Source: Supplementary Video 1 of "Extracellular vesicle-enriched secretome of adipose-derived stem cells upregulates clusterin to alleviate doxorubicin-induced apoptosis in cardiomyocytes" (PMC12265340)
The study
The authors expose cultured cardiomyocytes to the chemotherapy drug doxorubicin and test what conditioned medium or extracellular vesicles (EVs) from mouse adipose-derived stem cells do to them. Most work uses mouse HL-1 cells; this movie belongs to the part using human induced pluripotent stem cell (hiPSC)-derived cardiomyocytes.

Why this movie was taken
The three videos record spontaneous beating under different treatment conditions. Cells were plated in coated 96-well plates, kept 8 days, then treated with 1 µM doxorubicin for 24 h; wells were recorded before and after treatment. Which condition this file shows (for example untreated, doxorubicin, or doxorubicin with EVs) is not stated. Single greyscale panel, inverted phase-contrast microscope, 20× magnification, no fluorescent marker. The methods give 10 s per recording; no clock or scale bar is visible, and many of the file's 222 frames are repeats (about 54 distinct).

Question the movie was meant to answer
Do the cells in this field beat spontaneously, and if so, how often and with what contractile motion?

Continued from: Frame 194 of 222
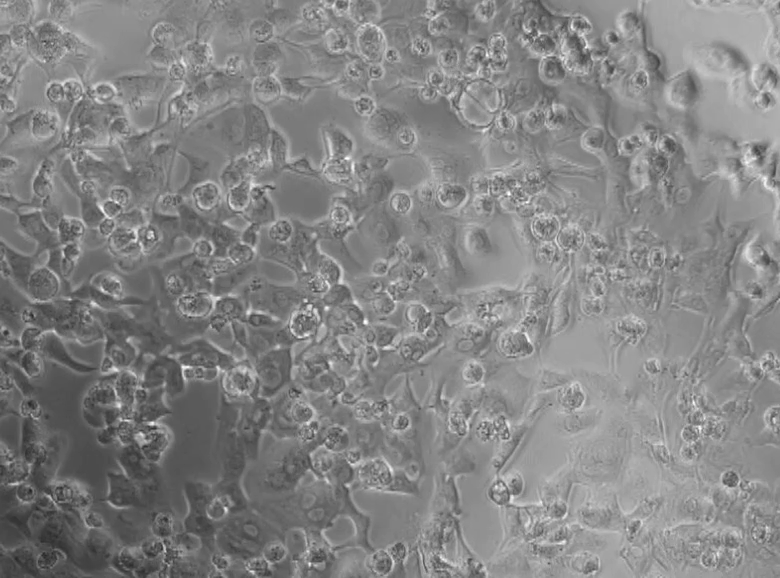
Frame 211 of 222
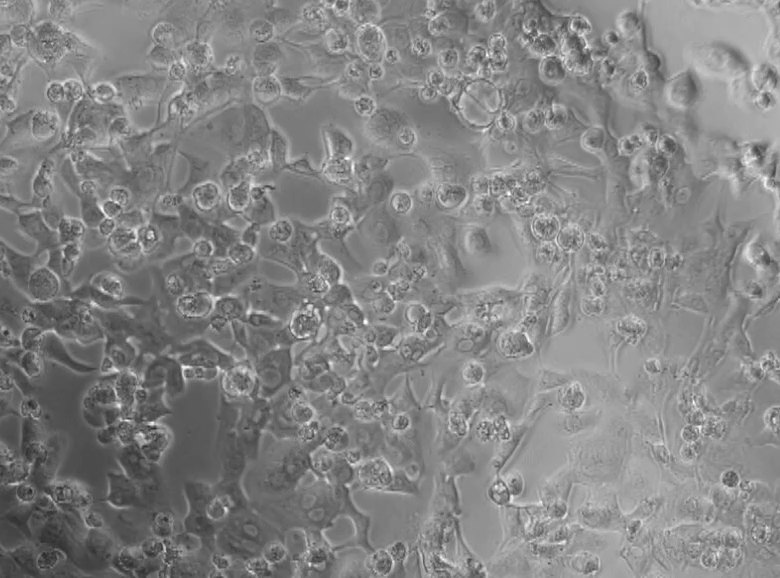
The cardiomyocytes finish the fourth relaxation and return to diastole. The process near the bare margin loses about two thirds of its displacement in the first 0.2 s, if the file spans 10 s, and is back at rest by the end of this interval; the cluster by the clear body creeps back from its small overshoot. Spread cells around the gaps keep their borders and stay joined.

Four complete beats make the answer for this field clear: the cells beat spontaneously, slowly and regularly, with a weak pull that is staggered from patch to patch. Each relaxation brings the layer almost back to its starting shape, so tension is not visibly building up. What sets the slow rate is still open. Immature or few pacemaking cells, a heavy load of non-myocytes, cooling during recording and doxorubicin could each lengthen diastole, and the same well before treatment would be needed to separate them.

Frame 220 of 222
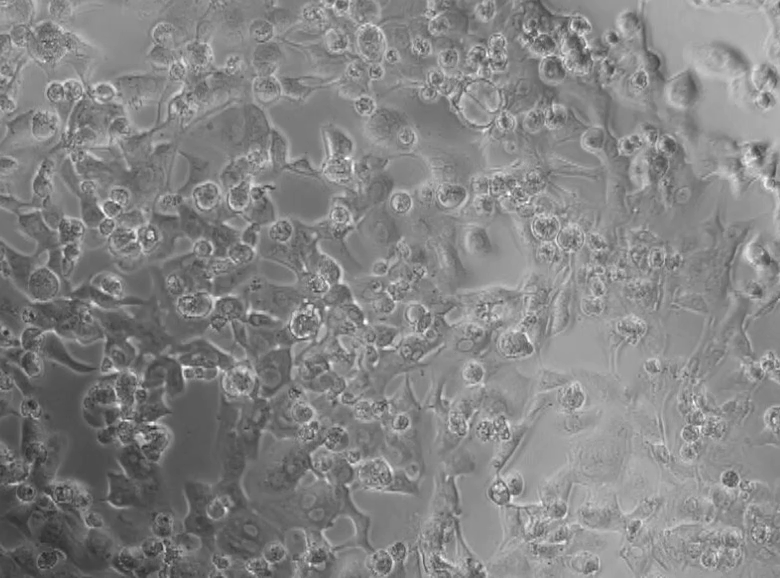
The cardiomyocyte network ends the recording in diastole. Over this last 0.4 s, if the file spans 10 s, the spread cells keep their borders, the bridges keep their length, and no patch starts to pull. The sarcomeres are probably relaxed and cytosolic calcium low.

This rest is expected: only about 1.4 s have passed since the last peak, and the earlier peaks were 2.5 to 2.7 s apart, so the next beat was not yet due. Over the whole recording the cells beat four times, at about 22 to 24 per minute, with the same patches leading and lagging each time. Rates in that range were common among isolated hiPSC-cardiomyocytes in one study (PMC3984432), so the rate alone marks neither health nor injury. Calcium or voltage imaging would show whether the staggered pull follows slow conduction or uneven calcium release; the treatment remains unidentified.

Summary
HiPSC-derived cardiomyocytes normally pace themselves: membrane and calcium clocks trigger action potentials, calcium release shortens the sarcomeres, and gap junctions share the impulse. Here the cells form a patchy network of spread cells and processes around bare gaps, with many rounded, granular, probably dying or poorly attached cells on top. The network beat four times, weakly and regularly. Assuming the file spans 10 s, beats began at about 0.3, 2.8, 5.6 and 8.3 s.

In each beat the cluster around the large clear rounded body and a lone granular cell moved early. The bridge along the bare gap and the process near the bare margin followed about 0.2 s later, and that process let go last. Neighbouring patches were pulled in opposing directions while the field as a whole stayed put. Movement lasted roughly 0.6 to 0.8 s, then the layer recoiled and rested for nearly 2 s. Peak travel was only a few per cent of a rounded cell's width, about equal in all four beats, and no contracture developed. The lasting sideways shift near 2.8 s is a stretch of the recorded image, not movement of the tissue.

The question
Yes, the cells in this field beat spontaneously: four beats 2.5 to 2.7 s apart, about 22 to 24 per minute. The contractile motion is small, spread over much of the field and staggered, with peaks at frames 12, 68, 129 and 190 and rest at frames 29–60, 94–120, 151–181 and 211–220. The pattern of pull repeats closely from beat to beat. The paper's two companion recordings, measured the same way, beat at roughly 70 to 75 per minute with larger displacements, so this field beats about a third as often. The answer is clear for rate and pattern, but coarse in timing, because only about five distinct images were recorded per second and there is a gap of half a second at the second peak. The rate depends on the 10 s length. The movie cannot identify the treatment: a slow rate would fit drug injury, but in other work anthracyclines lowered beat amplitude and raised the rate over 48 h (PMC7956936).

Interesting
1. The same patches lead and lag in every beat, by about 0.2 s. The repeat is well supported; its cause is not. Slow conduction through a broken network, uneven calcium release or slack in passive cells could each do it. In another hiPSC-cardiomyocyte sheet, contraction order did not follow electrical order (PMC7511828). Fast voltage and calcium imaging of the same field would separate these.

2. The leading cluster recoils slightly past its resting position and then creeps back. It is probably stretched by neighbours that shorten later, though the movement is close to the limit of what can be measured. Traction-force imaging at higher frame rate would test it.

3. A rounded body much larger than its neighbours, with a clear interior, sits in the cluster that leads each beat. It could be a swollen or vacuolated dying cell, or a fluid-filled blister, carried by beating cells below; confidence is low. Membrane and lysosome dyes with propidium iodide, and counts in treated and untreated wells, would show what it is and whether doxorubicin matters.

